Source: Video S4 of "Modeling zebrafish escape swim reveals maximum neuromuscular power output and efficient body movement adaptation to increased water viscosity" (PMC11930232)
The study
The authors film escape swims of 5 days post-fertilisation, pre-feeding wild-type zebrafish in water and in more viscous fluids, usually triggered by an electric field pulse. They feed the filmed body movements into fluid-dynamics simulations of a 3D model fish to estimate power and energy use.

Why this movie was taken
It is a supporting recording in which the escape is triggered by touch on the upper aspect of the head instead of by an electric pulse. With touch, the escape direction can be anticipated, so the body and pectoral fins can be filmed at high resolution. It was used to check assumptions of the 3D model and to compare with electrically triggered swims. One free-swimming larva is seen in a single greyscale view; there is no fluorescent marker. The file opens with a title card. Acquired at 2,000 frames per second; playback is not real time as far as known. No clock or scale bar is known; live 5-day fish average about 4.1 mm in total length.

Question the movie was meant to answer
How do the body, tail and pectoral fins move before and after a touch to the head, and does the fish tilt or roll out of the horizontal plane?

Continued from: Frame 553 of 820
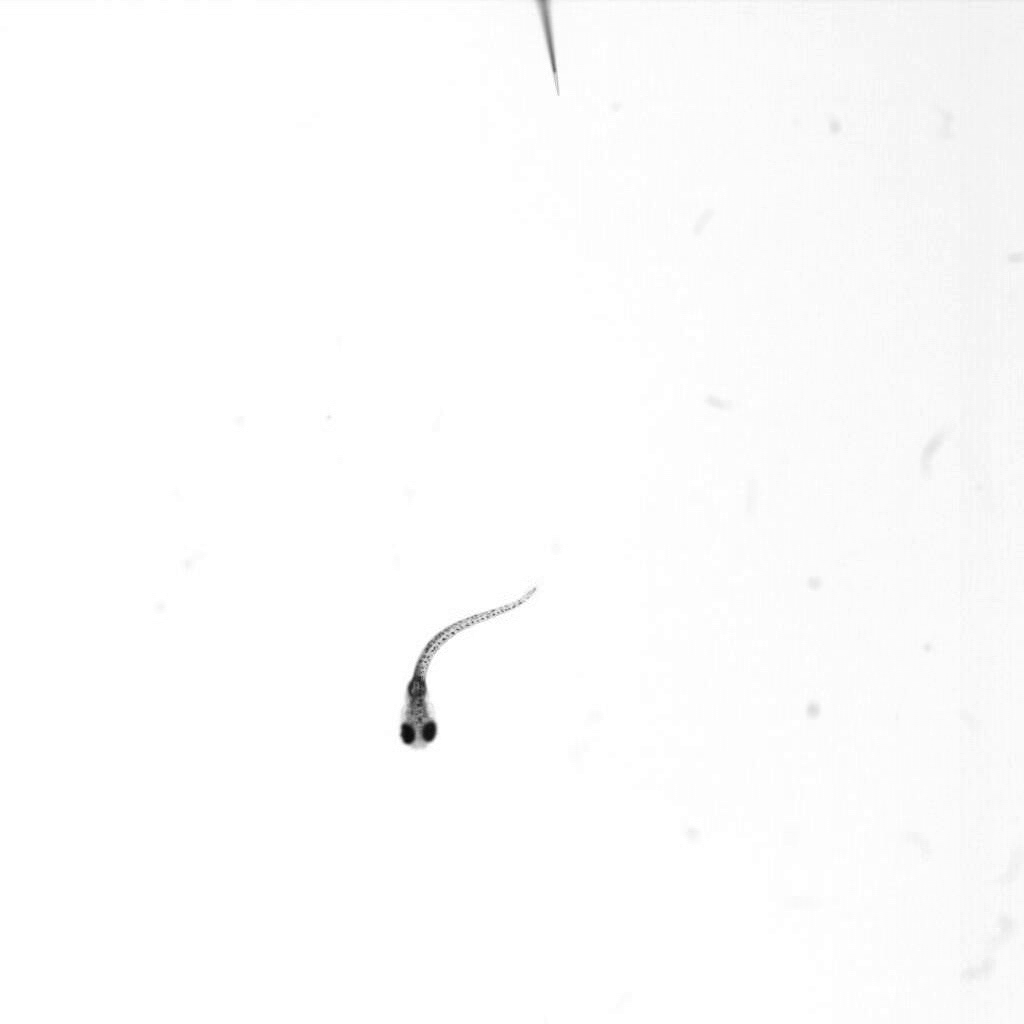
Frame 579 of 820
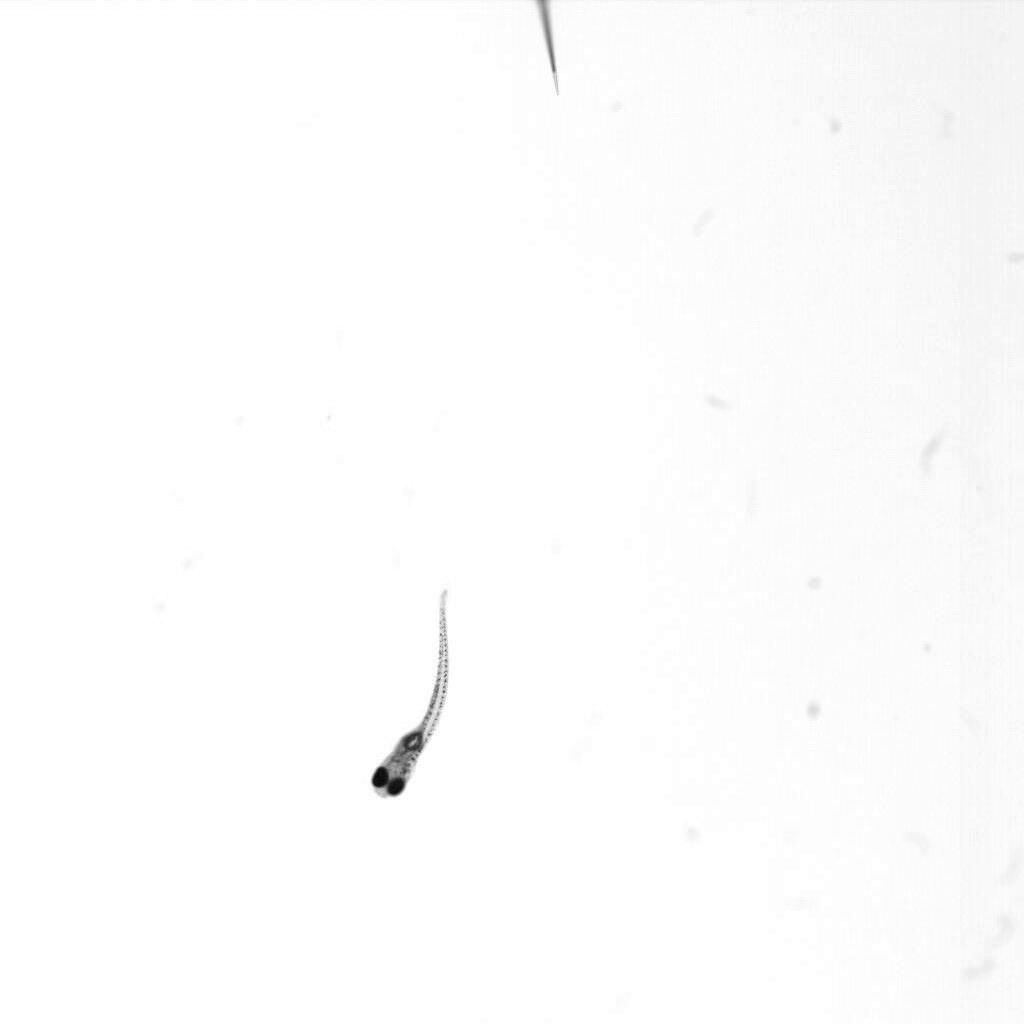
The larva's escape drive is fading into a glide. Counter-bend-side muscle probably contracts only weakly now: a shallow bend forms behind the swim bladder while the old C runs off the tail, leaving the body much straighter. The head swung only about 35°, well short of the earlier strokes. This half-beat has lasted about 15 ms, at 0.625 ms per frame, nearing the pre-touch slow-swim pace. Fast motor units may be dropping out, though elastic recoil and water drag could also help straighten the tail. The swim bladder advanced about 0.24 body lengths, at just over half its previous average speed.

Balance is changing too. The eye gap shrinks to about three quarters of its resting value, and the bladder lies toward the counter-bend flank while the trunk pigment rows, already separate, move further apart. The roll therefore now includes the head as well as the trunk, although one view cannot measure its angle. It also appears opposite in sense to the trunk roll of the C-bend, because the darker pigment row lies on the other side. The caption's wording, no roll large enough to deviate the swim vertically, is not excluded. No pectoral fin clearly projects.

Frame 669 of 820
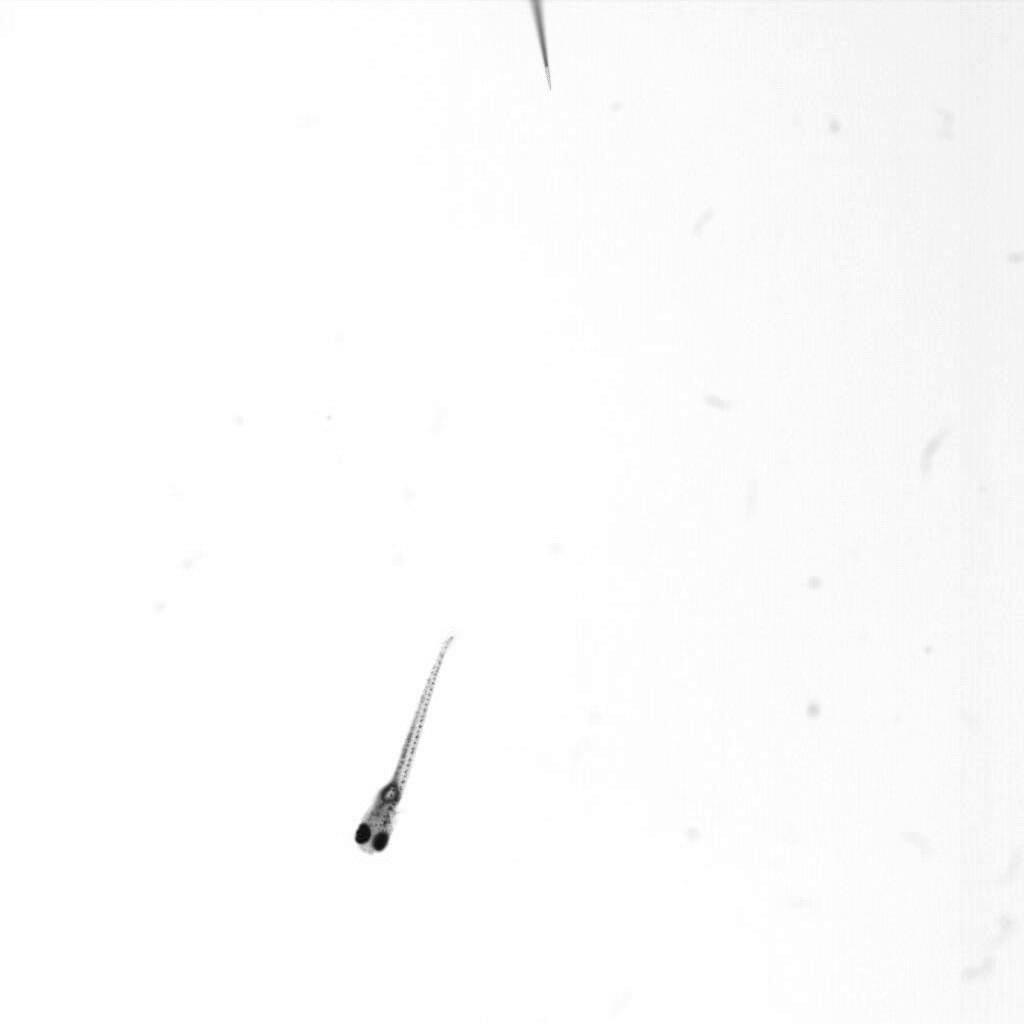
The larva is coming out of its escape and into a glide, after one last, slow alternation of the two sides. Counter-bend-side drive was not as weak as I suggested: its bend travelled to the tail end and sharpened there. First-C-bend-side muscle then probably contracted gently, giving a shallow trunk curve that also moved tailward and left a hook near the tip, now almost gone. The two tail bends peaked roughly 20–25 ms apart, at 0.625 ms per frame, about as slow as or slower than the pre-touch swim. This fits spinal drive falling silent, with elastic recoil and drag probably finishing the straightening.

The head yawed only about 10° and then held its heading. The swim bladder advanced about 0.25 body lengths, three quarters of it in the first half, as expected when drag outweighs thrust.

The roll peaked early in this stretch, with the eye gap at about 70% of its resting value, then partly reversed to about 85%. The bladder remains off-centre, so righting is incomplete. In the last third a thin edge projects from the first-C-bend flank where the pectoral fin opened before, so that fin has probably reopened slightly.

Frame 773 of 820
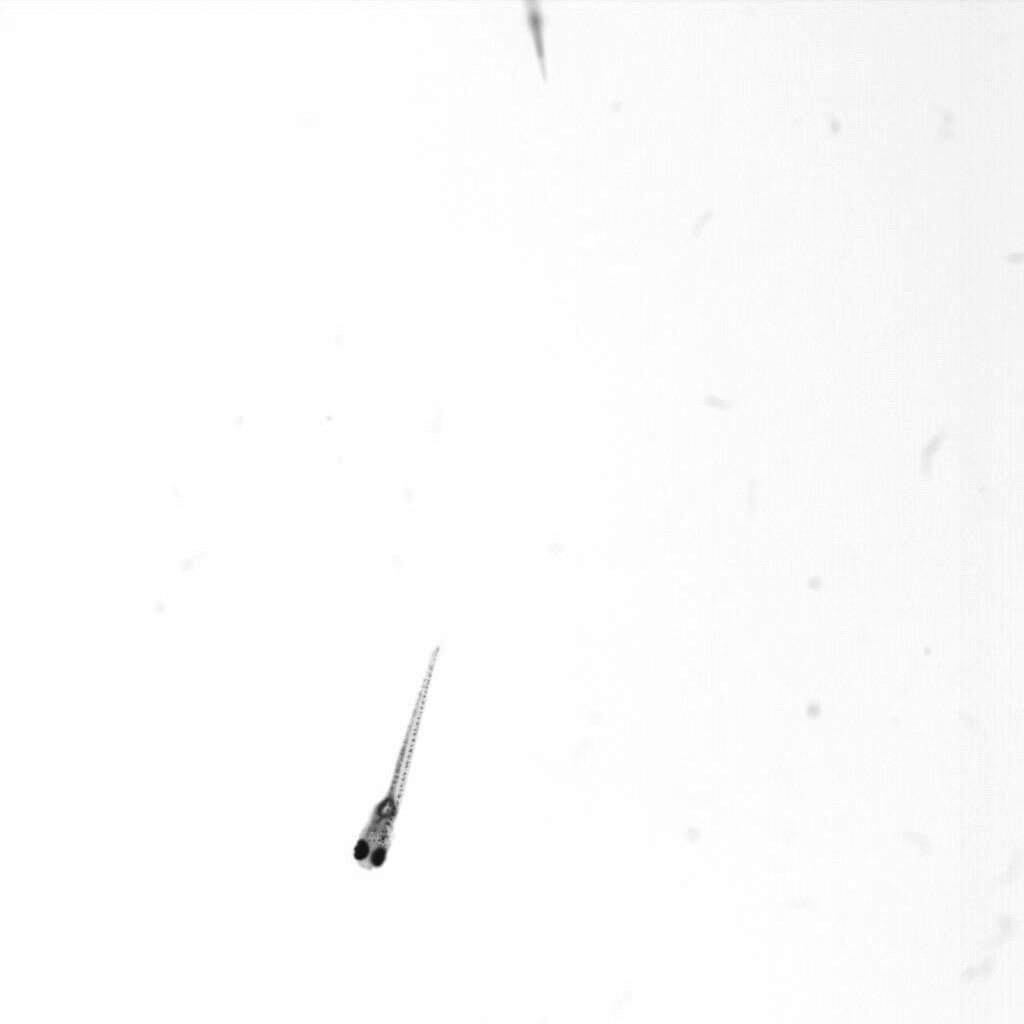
The larva's escape has ended in a passive glide that brings it almost to rest. The hook at the tail end straightens early and no new bend follows, so muscle on both sides is probably near silent, though weak tone would be invisible here. The swim bladder advances only about 0.06 body lengths in roughly 65 ms, at 0.625 ms per frame, about half of it in the first third. Viscous drag and little stored momentum explain such a quick stop in so small a swimmer.

The heading drifts by only a few degrees, with no sign of a renewed turn or second escape.

The bladder stays displaced toward the counter-bend flank and the trunk pigment rows stay asymmetric, so the roll persists. The eye gap does not widen further and even narrows slightly, so the partial righting has stalled; full vestibular correction is not evident over this short time. The body's length in view is unchanged, which argues against a marked change in pitch. The thin edge that I read as a slightly reopened pectoral fin fades within the first 20 ms, as if the fin folded again or turned edge-on, and no fin stroke follows.

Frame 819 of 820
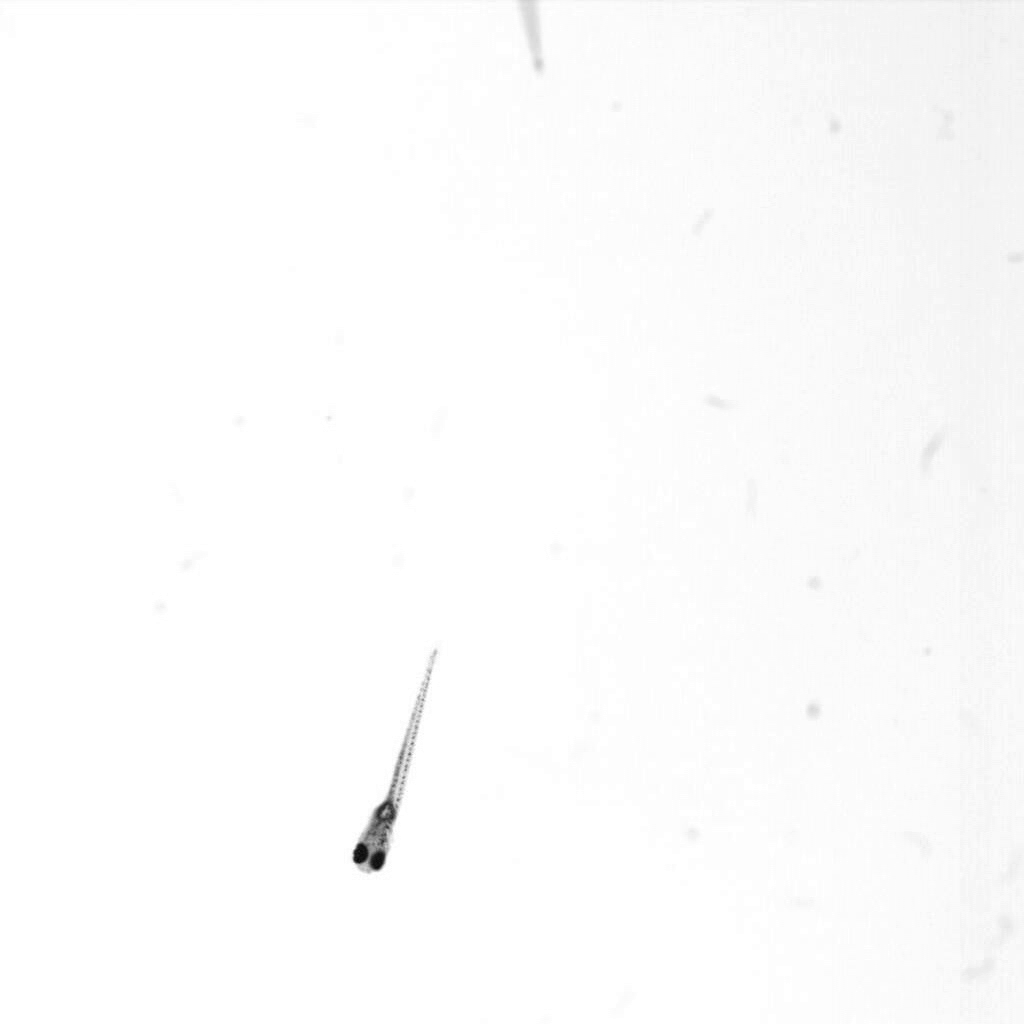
The larva is now almost at rest, and its axial muscle stays quiet to the end of the recording. The straight body creeps only about 0.01–0.02 body lengths along its heading in nearly 30 ms, at 0.625 ms per frame, with no new tail bend. Drag has probably removed nearly all the momentum. Nothing shows whether spinal circuits are fully silent or merely below the drive needed to bend the body.

The swim bladder and trunk pigment rows remain asymmetric, unlike the central bladder before touch, and the eye gap is still about four fifths of its resting value, so the late roll persists. No further righting is visible, perhaps because vestibular correction needs longer than this. Body length in view is steady, giving no sign of changing pitch. No pectoral fin projects, so the fins have not visibly resumed their pre-touch strokes.

The escape therefore looks planar only in its fast middle strokes. The trunk rolled during the C-bend and counter-bend, the tail probably tipped out of plane, and a roll returned as the beat slowed. None of this shows a large vertical displacement, which is what the caption excludes, but one view cannot measure depth.

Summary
The larva turns a head touch into a one-sided bend, then into tailward waves that push it away. In larval zebrafish generally, Mauthner-type neurons start the bend and spinal left-right inhibition with head-to-tail delays sustains the waves; none of these cells is visible here. Motion advances in alternating 2:3 steps, as if playback keeps four of every five acquired frames, so times assume 0.625 ms per frame.

The larva rested (frame 145), then by frame 249 began a slow bout with alternating fins and caudal tail beats near 25 Hz. The escape began around frame 416: the head turned through about 220° in roughly 12 ms, swung back about 135° in the next 10 ms (frame 457), then turned about 165° again (465–479). Alternating C- and S-shaped bends carried the larva away from the probe, with half-beats of about 7.5–8.5 ms, near 60 Hz (479–525), lengthening to about 9, 11 and 15 ms (537, 553, 579) as head yaw shrank. After one last slow alternation the larva glided (669) and was almost at rest by 773–819, probably as muscle drive faded and drag took over.

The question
Body and tail are clear: slow caudal beats before the escape (frames 249–353), then a C-bend, counter-bend and tailward waves (457–553), then straightening (579–669). The pectoral fins open in turn during the slow bout, trail half open just before the turn, and fold within about 2 ms of its start (frames 419–423). None clearly projects during the strokes; one probably reopens slightly and briefly around 645–690. The exact moment of touch is not resolved.

The fish does leave the horizontal posture at times. Trunk pigment splits into two rows in the C-bend and counter-bend (417–431, 445–455) while the eyes stay nearly level, suggesting a trunk twisted relative to the head. The tail then blurs and the body looks about a sixth shorter (449–461), suggesting brief tail tilt. The fast middle strokes look level (461–533). From about 535 the trunk rolls again; the head joins by 579, and the roll peaks near 589, partly recovers and persists. One view cannot measure these angles or any depth change.

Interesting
1. The largest bends took longest: the opening swings of 135–220° lasted 10–12 ms, while the fastest half-beats came later with swings of 75–110°. At the end, rhythm and yaw fell together. Drive may shift from a strong one-sided command to spinal alternation, though recoil and body inertia also shape yaw. The order is fairly sure for this fish, the cause unsure. Tracking curvature in many larvae, with motor-nerve recordings in paralysed ones, would test it.

2. The trunk rolled in the C-bend and counter-bend, and later apparently in the opposite sense as the beat slowed. The probe's push, unequal upper and lower trunk muscle, or an overcorrection could each contribute. Confidence is moderate that it rolled, low for the cause. A synchronized side view, comparing touch with electric pulses and including larvae lacking utricular otoliths, would test it.

3. The escape followed a fading slow bout, and the probe overlapped the head for at least 40 ms before the turn without triggering it; the turn came once the probe lay over one eye, and went away from that side. Contact may have come late, or ongoing swimming may have reduced touch sensitivity. Confidence is low. Force-sensing probes applied at rest and at set phases of swimming would separate these.

